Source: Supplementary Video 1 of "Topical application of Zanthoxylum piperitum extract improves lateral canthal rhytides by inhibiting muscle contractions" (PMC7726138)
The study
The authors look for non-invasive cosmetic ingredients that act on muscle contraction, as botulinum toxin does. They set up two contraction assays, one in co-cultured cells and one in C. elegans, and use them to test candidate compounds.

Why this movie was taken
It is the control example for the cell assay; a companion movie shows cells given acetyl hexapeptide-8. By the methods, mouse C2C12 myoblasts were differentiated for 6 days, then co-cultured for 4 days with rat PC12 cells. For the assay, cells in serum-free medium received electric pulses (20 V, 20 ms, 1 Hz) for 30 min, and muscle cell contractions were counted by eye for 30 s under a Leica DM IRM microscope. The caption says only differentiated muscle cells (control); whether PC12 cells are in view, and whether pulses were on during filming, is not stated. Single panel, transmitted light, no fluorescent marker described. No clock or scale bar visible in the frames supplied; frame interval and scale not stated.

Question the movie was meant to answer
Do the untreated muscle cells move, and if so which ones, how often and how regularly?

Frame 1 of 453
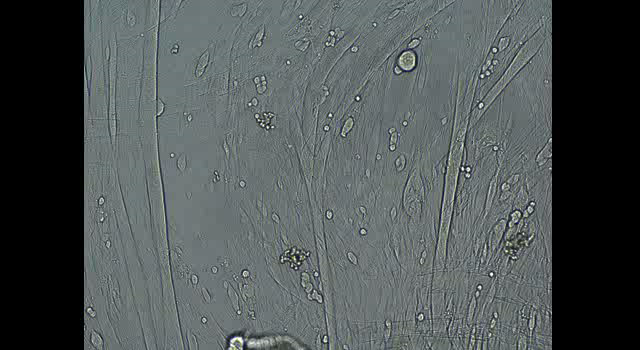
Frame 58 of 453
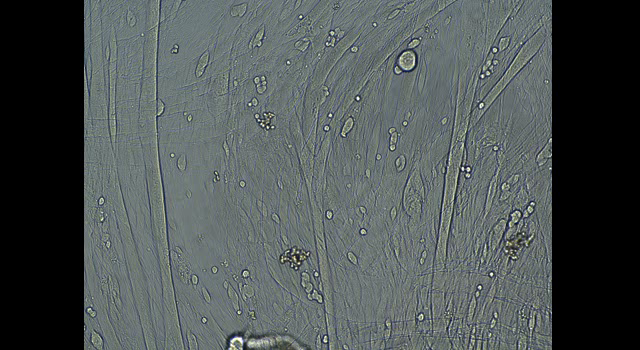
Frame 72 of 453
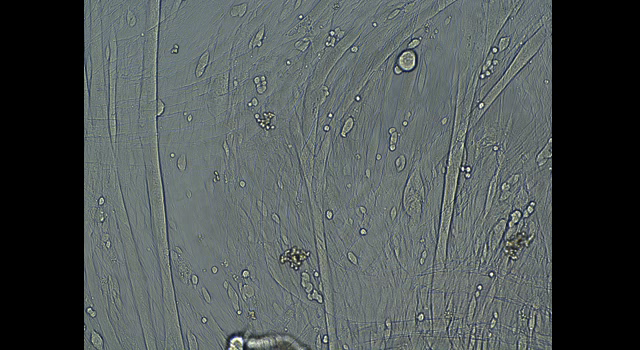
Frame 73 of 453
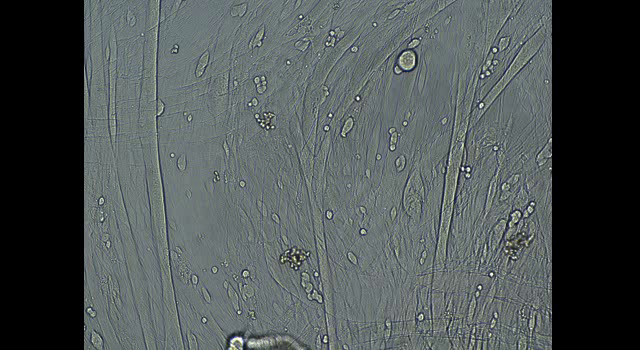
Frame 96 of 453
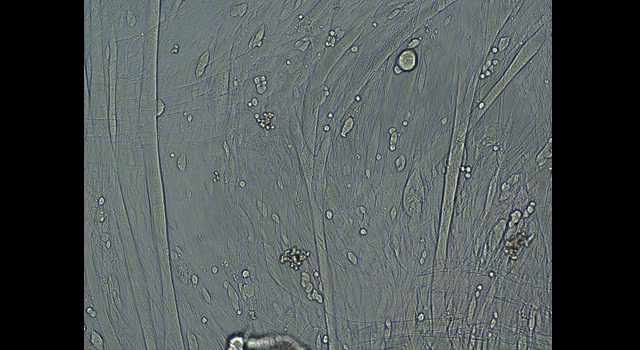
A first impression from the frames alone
Three contractile rhythms coexist in one untreated field. Tracked over the movie, the main myotube group twitches about 87 times, the oblique arm about 45 and the large round cell about 57, with mean gaps of about 5.2, 10.0 and 7.9 frames. The slower rhythms slide through the main one. A pulse reaches the whole dish, so cells that follow it should keep a fixed delay after it, even if they drop beats. Drifting phase therefore suggests that at least two units fire from their own membrane or calcium oscillator. If so, a contraction count in this assay would mix paced and spontaneous activity. The counts come from tracking. The spontaneous origin is inferred, because the pulse state during filming is not stated.

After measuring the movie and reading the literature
Three unlocked beats in one muscle-cell dish
In one untreated dish of muscle cells three units twitch at three unrelated rates, so they very probably do not all follow one electrical pulse, and a by-eye contraction count depends on which one is watched.

What cannot be tested comes first: no pulse log, pulses-off film, calcium signal or nerve block exists, so the cause of these rhythms is open.

What is seen is firm. Over 453 frames the main group beat 87-88 times, the oblique arm 45 and the round cell 57, matching the first reader. A frequency map gives clean territories: long left myotube, central tube, fork stem and left limb share one rhythm; the oblique arm has a second; the round cell a third. Blank substrate has none, and none falls on the 12-frame compression period. All three pairs are unlocked and drift by cycles. The treated movie repeats this in its one pair: neighbouring bundles beat 37 and 42 times in 414 frames, slipping 4.7 cycles.

Could one shared pulse with missed beats do this? My first test said no too strongly. The gaps of unlocked units shrink and stretch partly together, probably because frames are missing, and with that uneven clock the lattice test cannot see pulse periods of 2.6 frames or less. A phase test immune to the clock was then run. Simulated pulse-following units exceed the data for periods of about 2.6 frames or more; the data sit within chance (15.9; null 14.7-23.9). Shorter periods escape this test. They are opposed only by gap spread in the last 110 frames, where no period from 0.8 to 5.4 frames fits all three units, marginally so at 0.8. A shared pulse is therefore unlikely (about 7%), not impossible.

So at least two of the three units very probably keep their own time. Whether they do so by membrane, calcium or local nerve drive is untested, and the round cell may be tugged by something hidden. 'Paced plus spontaneous' is unproven: at about 10 frames per second the arm would sit at 1 Hz, at 15 none would, and the frame rate is unknown. The paper states 1 Hz pulses for 30 min and counting for 30 s, not whether pulses were on.

The paper gives one contraction rate per condition and does not mention several rhythms. Spontaneous beating of C2C12 myotubes is known (PMC3534077), as is unsynchronised spiking in young myotube cultures (PMC6190753). This is a new instance of known behaviour. Its use is a caution: within this one control field the count varies almost twofold with the unit chosen, more than the 26% effect reported for the peptide. One field per condition cannot show that published numbers were biased.

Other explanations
1. One dish-wide pulse with dropped beats: about 7%. Against it: phase test and gap spread. For it: the lattice test does not exclude short periods, and delays that vary from beat to beat were modelled only as small jitter (SD 0.3-0.6 frame).
2. Sampling or codec artefact: about 2%. One common 1:1 rhythm would alias to the same rate in every unit; twitches are resolved over several frames; peaks are off the 12-frame period. The uneven clock acts on all units together.
3. One unit paced 1:1 and others not (sub-case of the best explanation): about 25%. Near 10 frames/s the arm, and one bundle of movie 2 (0.101), would be near 1 Hz; near 5.2 the main group would be; at 15 none. Frame rate is not recoverable. No unit stands out as clock-like: gap CVs after clock correction 0.108 main, 0.060 arm, 0.050 round.
4. Round cell passively pulled by a hidden unit: about 15%. No neighbour in view shares its rhythm; it may not be muscle.
5. Local PC12 drive of separate units: about 15%, untested.
6. Coupling of arm and main: not detected (p 0.117 and 0.545); weak coupling not excluded.
7. Shared jitter is a real common rate change, not missing frames: about 20%.
3, 4, 5 and 7 may hold together with the best explanation.

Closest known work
Nearest: PMC3534077 (opened). Same: C2C12, 1 Hz pulses; a few day-5 myotubes contract spontaneously unstimulated. Differs: under pulses most contract in step; the passages found report no several unlocked rhythms in one field.
PMC6190753 (opened): primary skeletal myotubes on electrode arrays; young cultures have sites spiking somewhat randomly to one another, some tonic, later synchronised. Same principle, by electrodes, not C2C12.
PMC5095645 (opened): rat myotubes fire spontaneously without neurons; cites expected electrical independence of mature myotubes and finds coupling by incomplete fusion.
PMC7599749 (opened): human muscle with rat spinal cord; individual, later synchronous, nerve-driven contractions near 1.2 Hz.
PMC13394671 (opened): no match for 'spontaneous' or 'synchron'. PMC10427763 (opened): movement assay of light-driven myotubes; no independent rhythms in the passages found.
Left as new: only the measured instance, three unlocked rates in one C2C12/PC12 assay field and two in the treated field, and the caution for this count.

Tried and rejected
Codec artefact (12-frame spikes exist but are off the rhythms). Low-order locking. Arm-main coupling (not detected). Common-lattice test: first taken as decisive, then found underpowered for pulse periods of 2.6 frames or less once the uneven clock is included, and replaced by the clock-immune phase test and gap spread. Apparent skipped beat of the long myotube near frame 255-265: a weak premature beat at all main sites. Movie 2 FFT ran out of memory, redone. The time-base residual script stopped with an error in a check and was redone in a check.

